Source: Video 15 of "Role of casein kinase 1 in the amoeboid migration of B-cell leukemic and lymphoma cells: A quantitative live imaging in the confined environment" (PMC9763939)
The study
The authors confine human B-cell leukemia and lymphoma cell lines between the dish surface and an agarose gel, film them live and track their nuclei, to compare how the cells behave with different stimuli and inhibitors.

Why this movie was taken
It shows MAVER-1 cells (a mantle cell lymphoma line) on a surface coated with the integrin ligand VCAM1, with the chemokine CCL19 (200 ng/ml) mixed uniformly into the gel, so there is no imposed gradient. Single panel: transmitted light in grey, Hoechst 33342-stained nuclei in blue. Widefield, one frame per 10 s, 60 frames; printed clock (min:s) 00:00 to 09:50. Scale bar 50 µm.

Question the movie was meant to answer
How do confined MAVER-1 cells behave over about 10 min with both stimuli present, and do individual cells differ?

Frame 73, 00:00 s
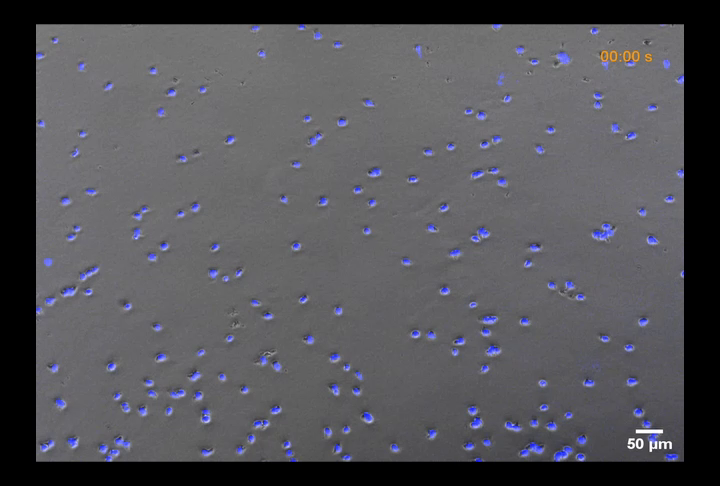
These are MAVER-1 mantle cell lymphoma B cells, pressed between a VCAM1-coated surface and agarose; the movie's opening title gives the treatment as VCAM1 coating plus 200 ng/ml CCL19. In lymphocytes generally, CCL19 binds CCR7, whose Gi signalling promotes actin assembly at a leading edge and shifts the integrin α4β1 (VLA-4) towards a state that grips VCAM1. Myosin II contracts the cortex and rear, and confinement lets that contraction and cortical flow push the cell forward even with weak adhesion. With CCL19 uniform, any polarity must arise within each cell, so the expected response is chemokinesis, faster or more frequent movement without a shared direction. Human T cells under agar respond this way to uniform CCL19 (PMC8033042). The experiment asks whether the cells polarize and travel, and whether all of them do.

At the start, the population is dispersed, mostly as single cells with some pairs and small clusters. Most cells are compact, and the Hoechst-stained nucleus fills much of each one, as is typical of lymphoid cells, so nuclear tracks should follow cell position well. Some cells are already polarized, with the nucleus at one end and a dark tail, probably a uropod, at the other. The tails point in different directions, so they are not just the one-sided shading of transmitted light, and these cells polarized before filming began. A few diffuse Hoechst patches without a clear cell outline are probably damaged cells or released DNA. Motility cannot be judged from one frame.

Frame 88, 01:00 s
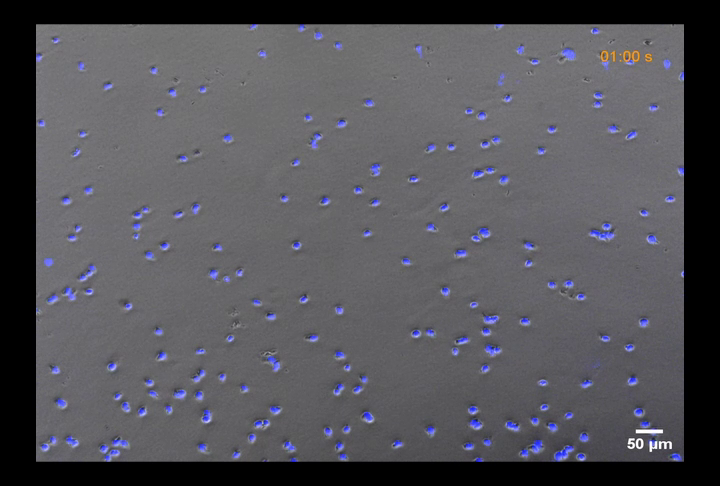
The population is already splitting into movers and non-movers. Within a minute some MAVER-1 cells carry their nuclei about 7 to 11 µm, roughly one cell diameter, while many single cells stay compact and in place. The movers head different ways, some even in opposite directions, and debris stays put, so this is self-driven crawling rather than drift or flow. That fits polarity arising separately in each cell, as expected without a gradient, but does not show that CCL19 triggered it.

Several moving cells also stretch, and their nuclei become oval along the direction of travel. In amoeboid lymphocytes this speed is typical of actin-driven front protrusion coupled to myosin II contraction, which probably also deforms the nucleus here. The stationary cells may be unpolarized or held too firmly by VCAM1; one minute cannot distinguish these from a pause.

In a few close groups, nuclei rearrange, and one elongated Hoechst signal becomes two-lobed within about 20 s. This is probably two touching cells shifting or a nucleus bending, with no evidence of division.

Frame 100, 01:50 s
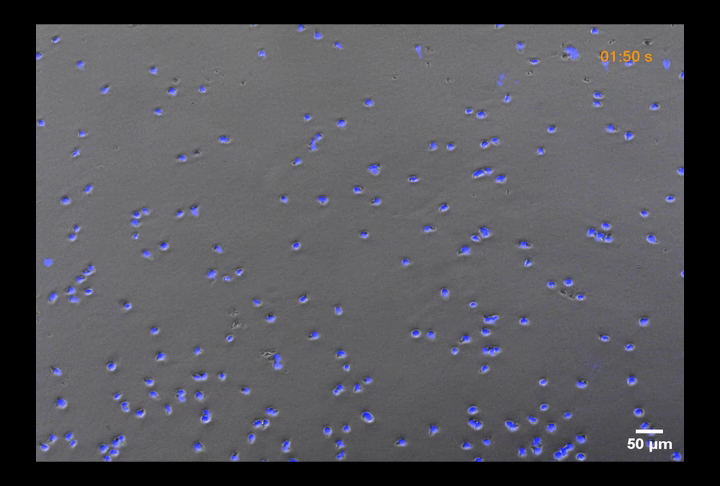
The mover and non-mover split persists, so the still cells were not just in a brief pause. Some MAVER-1 cells carry their nuclei another 7 to 10 µm in 50 s, roughly 10 µm/min, still in different directions. One isolated cell advances in small, steady steps the same way throughout, suggesting its front-rear polarity holds for tens of seconds without a gradient, probably through sustained actin assembly in front and myosin II contraction behind. Many compact neighbours stay in place on the same VCAM1 surface, so the difference may lie in each cell's polarity or adhesion state, although local coating or confinement could also vary.

Shape and travel are only loosely linked: some elongated nuclei become rounder, which fits a stretched cell relaxing or changing its orientation. In small groups, touching nuclei pivot around each other and a few spread apart, suggesting that the cells can crawl over or past neighbours despite contact. This supports rearrangement rather than division.

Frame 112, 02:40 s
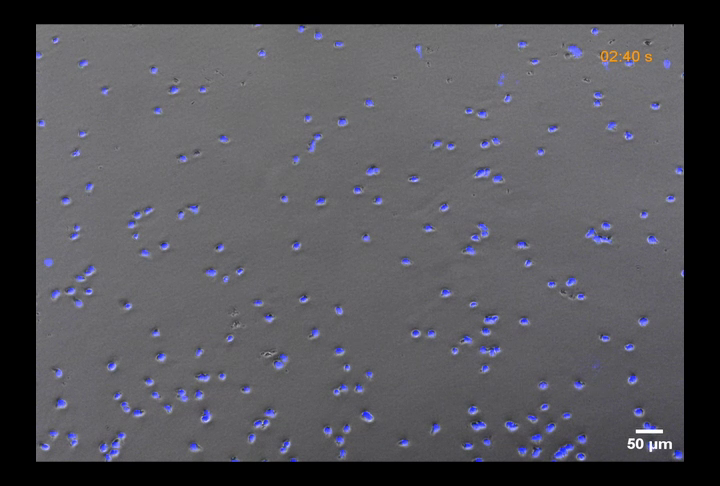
The moving MAVER-1 cells are now sliding over and past each other, so much of the change in Hoechst shape comes from cells overlapping. Beside a nearly stationary neighbour, a broad oval signal opens into a bent hook within about 30 s. It carries about as much Hoechst as two nuclei, two bodies could be made out in it at 00:00, and two cell outlines show in it now, so it is a stacked pair coming apart rather than one bent nucleus. Another broad, isolated signal becomes two-lobed and also shows two outlines. Nuclei in one tight cluster flatten and string out into a line, which fits cells being drawn past each other, though some real nuclear squeezing is likely in lymphocytes and cannot be separated here.

Beside the debris, one cell with a dark tail has crossed the side of a neighbour it met at about 01:00 and is now beyond it, while the neighbour has shifted only a few micrometres. The crawling cell probably keeps its own front-rear polarity through the contact.

Elsewhere, a few cells carry their nuclei about 8 to 11 µm in 50 s, in different directions and at a pace similar to before. Many compact cells still hold position, so nearly three minutes of exposure in view has not visibly recruited the whole population into movement.

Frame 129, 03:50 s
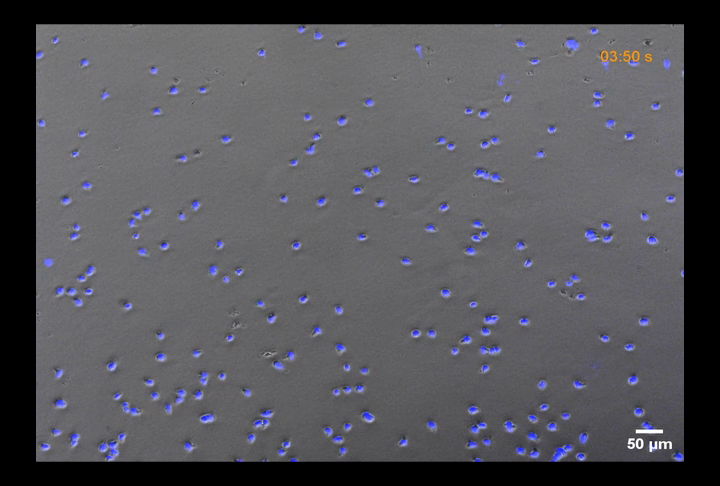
The moving MAVER-1 cells now mostly slide around and away from each other. The stacked pair that made the hooked Hoechst signal has separated into two nuclei about 20 µm apart, and at least two other broad signals also resolve into neighbouring nuclei. Overlapping cells coming apart explains this better than division, since no condensed chromosome plate is seen, though widefield cannot fully exclude it.

Beside the debris, the cell that crossed its neighbour moves away by about 15 µm in 70 s, trailing a dark tail, while the neighbour stays and remains elongated, so contact does not make them move together. A large, elongated Hoechst signal turns by nearly a right angle with little net travel. Two nuclei were distinct in it at 00:00, so this is a tight pair pivoting rather than one cell turning its axis. Probably actin protrusion and myosin contraction pull against weak cell-cell contacts. Isolated movers advance about 7 to 10 µm in varied directions, while many compact cells still hold position.

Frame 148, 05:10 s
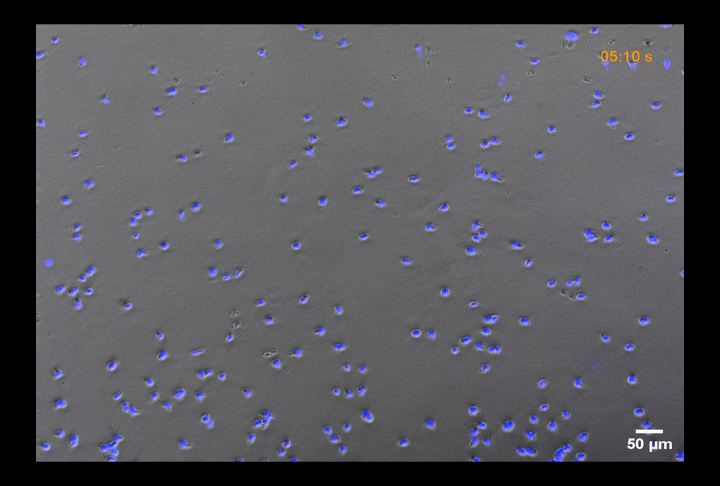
Some MAVER-1 cells are still crawling independently at about 10 µm/min, and contacts are now forming as well as breaking. One cell near the debris moves steadily, about 14 µm in 80 s, while a narrow extension trails from its rear, as it has since the start. This looks like a uropod, the contractile rear of a polarized lymphocyte, where myosin II probably helps pull adhesions off VCAM1. Elsewhere a cell crosses about 13 µm to lie against a stationary neighbour, and another leaves a small cluster. With no shared heading, these meetings need no attraction between cells.

An isolated cell with a nearly round nucleus at 04:00 stretches it into a thin rod, mostly within about half a minute, so that by 05:00 it is twice as long as wide, with little net travel. It has no visible neighbour to overlap, and the stained area hardly changes, so this is good evidence for true nuclear deformation. Its ends may be pulling against each other, or its rear may be stuck. A nearby pair swings from one above the other to side by side, again favouring rearrangement over division. Most compact cells remain in place past five minutes.

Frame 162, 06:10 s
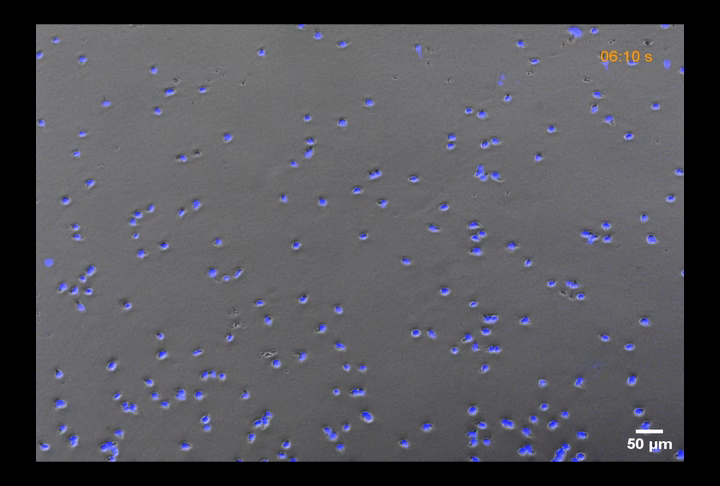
The same split continues past six minutes, with some MAVER-1 cells crawling about 7 to 11 µm in this minute while most compact cells keep their place. The split is not fixed, though. A cell beneath a small trio had stalled from about 03:00 to 05:10 and become rounder. It now shows a dark tail again and crawls about 11 µm with the tail behind, so a cell can lose its polarity and rebuild it within minutes. The lower cell of a touching pair, in place for nearly the first five minutes, has started to slip away and is now about 9 µm from where it began. The cell near the debris advances another 10 µm but begins to turn. A cell near the trio crawls the opposite way, so there is still no shared heading.

Contacts keep turning over. One broad Hoechst signal in a cluster draws out into two offset nuclei, again best explained by overlapping cells sliding apart, while two cells elsewhere close their gap and end up touching. With random crawling, both outcomes are expected.

The isolated rod-shaped nucleus stretched further until about 05:30 and is now slightly shorter, though still about twice as long as wide, with almost no net travel. Probably a stuck end is slipping or cortical tension is easing.

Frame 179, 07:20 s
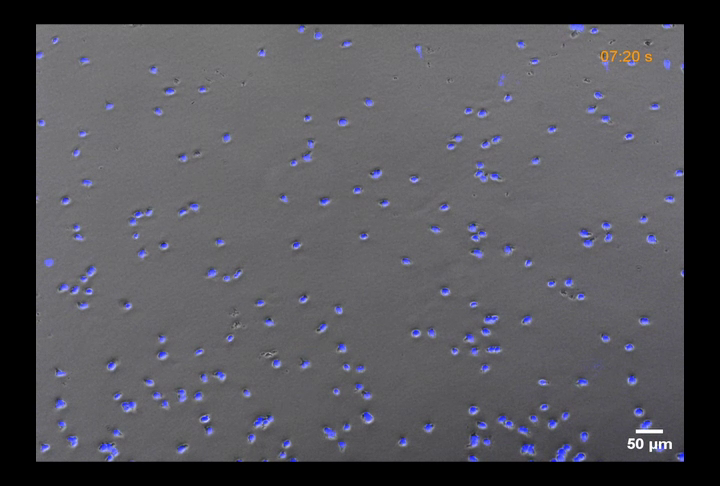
The MAVER-1 cells are still crawling one by one, with no sign of recruiting their compact neighbours or agreeing on a direction. Over these 70 s several cells shift their nuclei about 7 to 11 µm, some in opposite directions, so the movers are no faster than before. With CCL19 uniform, movement is sustained only in a subset, perhaps those cells with enough polarity and adhesion turnover to let go of VCAM1.

Contacts keep turning over both ways. One touching pair separates progressively into two nuclei about 20 µm apart, each with a dark tail pointing back towards the old contact, while in a row of three the middle cell closes up against one neighbour. Near the debris, a broad, two-lobed Hoechst signal becomes one compact nucleus by 07:20. A stretched nucleus may have recoiled as the cortex relaxed, or two cells may have stacked. Widefield cannot tell which, so broad signals should not be counted as single deformed nuclei, nor splitting ones as divisions.

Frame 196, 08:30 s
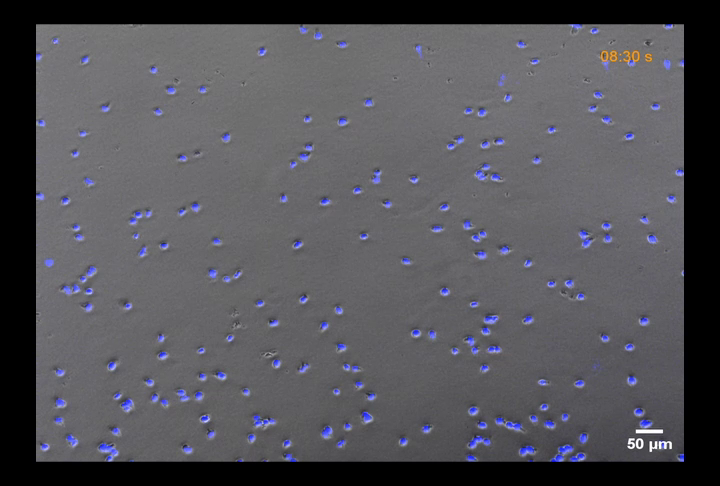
The MAVER-1 cells are still moving as individuals past eight minutes. A few carry their nuclei about 8 to 11 µm in 70 s, with no shared heading, while most compact neighbours barely move. One cell pulls about 12 µm away from a close trio, mostly after 07:50, as its nucleus narrows. It is the cell that slid out of the hooked pair earlier and then slowed, so this is a mover resuming after a lull rather than a still cell starting up. It is probably regaining polarity or releasing its hold on VCAM1 or its neighbours.

The opposite also happens: a cell crawls a similar distance, tail behind, to join the end of a touching row. With contacts still breaking elsewhere, chance encounters explain this without attraction.

An isolated broad Hoechst signal gradually lengthens and becomes two-lobed by 08:30. It already showed two cell outlines at 02:40, 03:50 and 05:10, so two stacked cells are sliding apart after minutes in contact, rather than one nucleus constricting. Without visible condensed chromosomes, neither this nor the spreading signals in crowded clusters shows division.

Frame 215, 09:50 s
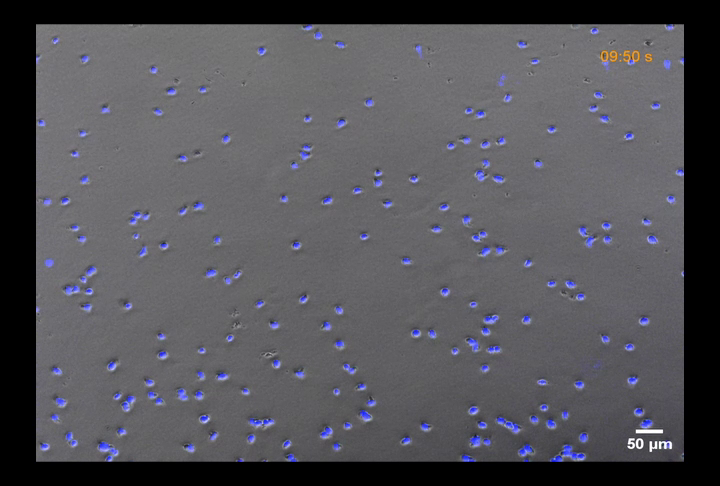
The MAVER-1 cells finish the ten minutes as they began, with a motile minority among mostly stationary neighbours and no common heading. In these 80 s, several cells move their nuclei about 10 to 15 µm in different directions, so there is still no speeding up. Over the whole movie about a third of the tracked nuclei end more than 10 µm from where they started, and over half end within 5 µm.

Two neighbours heading towards each other close their nuclear spacing from about 43 to 26 µm, fastest around 08:30 to 09:00 and more slowly after 09:10. Each has a dark projection at its rear, opposite its direction of travel, which looks like a uropod. The slowing probably reflects weaker protrusion or a rear still held by VCAM1. One such encounter does not show attraction.

The isolated two-lobed Hoechst signal separates by 08:50 into two nuclei, which end about 20 µm apart, again favouring overlapping cells over division. Overall, individual cells differ strongly, consistent with polarity and adhesion being set cell by cell. In the companion movie of unstimulated MAVER-1 cells, none of 80 tracked nuclei ends more than 10 µm from its start, so the stimulus probably raises the motile fraction, though one field each cannot separate CCL19 from VCAM1.

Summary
MAVER-1 lymphoma cells crawl between a VCAM1 surface and agarose containing 200 ng/ml CCL19, as the movie's title states. In lymphocytes generally, actin pushes the front, myosin II contracts the rear, and VLA-4 grips VCAM1. Uniform CCL19 would signal through CCR7 without giving a direction.

Some cells already had uropod-like tails at 00:00. Movers and non-movers differed by 01:00, and the split lasted to 09:50. Of 173 nuclei tracked almost throughout, 54 (31%) ended more than 10 µm from their start and 57% ended within 5 µm. The better movers covered about 7–12 µm per minute. The fastest tracked cell, beside the debris, kept about 13 µm/min on a curved path, ending 72 µm away. Two others travelled about 74 and 64 µm net, in opposite directions. Headings were spread evenly and the field drifted less than 1 µm.

Contacts formed and broke throughout. Several broad Hoechst signals, including the hook of 02:40, were stacked cells that later separated. One isolated nucleus stretched to about twice its width by 05:00, peaked near 05:30 and was round again by 09:30 at the same place, better evidence for reversible deformation. No division was evident.

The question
Confined MAVER-1 cells crawled as individuals over ten minutes, and they differed strongly. A minority travelled in varied directions, while most held position on the same surface. The movie answers this part clearly: compare 00:00, 05:10 and 09:50, with 01:00 showing the early split. Cells that moved far in the first half tended to do so in the second (rank correlation about 0.7), but the classes are not fixed: one mover stalled, rounded and set off again by 06:10, and a still cell began to leave its partner after about 05:00. The movers did not speed up or recruit the others.

What causes the movement is only partly answered. In the companion movie of unstimulated cells, none of 80 tracked nuclei ended more than 10 µm away, so the stimulated cells were clearly more motile. That fits human T cells under agar, which hardly migrate without CCL19 and do so with it at uniform concentration (PMC8033042). But this is one field of each condition, at different cell densities. The control is labelled only "unstimulated", so CCL19 and VCAM1 cannot be separated, and there is no before-treatment period.

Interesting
Crawling past a neighbour: one cell lies against a stationary cell by 05:10, is still within about 20 µm of it at 07:20, and is about 30 µm away, beyond it, by 09:50, barely displacing it. The cell beside the debris does the same faster, crossing its neighbour between about 01:00 and 03:00. Contact may not stop these cells, as it does many fibroblasts. I am confident of both paths, less of the rule. Track many encounters with membrane labels.

Convergence: two cells approach from about 147 µm apart at 00:00 to 26 µm at 09:50, on nearly opposing paths, with a shared lull from 03:00 to 05:00. Among moving cells that started within 150 µm of each other, more pairs drew apart by over 30 µm than drew together, so chance plus persistence is likeliest. Local cues or chemokine depletion remain possible. Confidence in attraction is low. Compare tracked pairs with simulated persistent walks, then block CCR7.

A travelling large Hoechst body: beside debris near the field edge, an unusually broad signal, with about three times the Hoechst of a typical isolated nucleus, moves over 50 µm between 00:00 and 07:20 and then crosses the field edge, its dark tail last. The single trailing tail suggests a polarized, living unit, either a multinucleate or polyploid cell or a tight group moving as one. I am confident it moves, unsure what it is. Confocal imaging with membrane and viability dyes would tell.

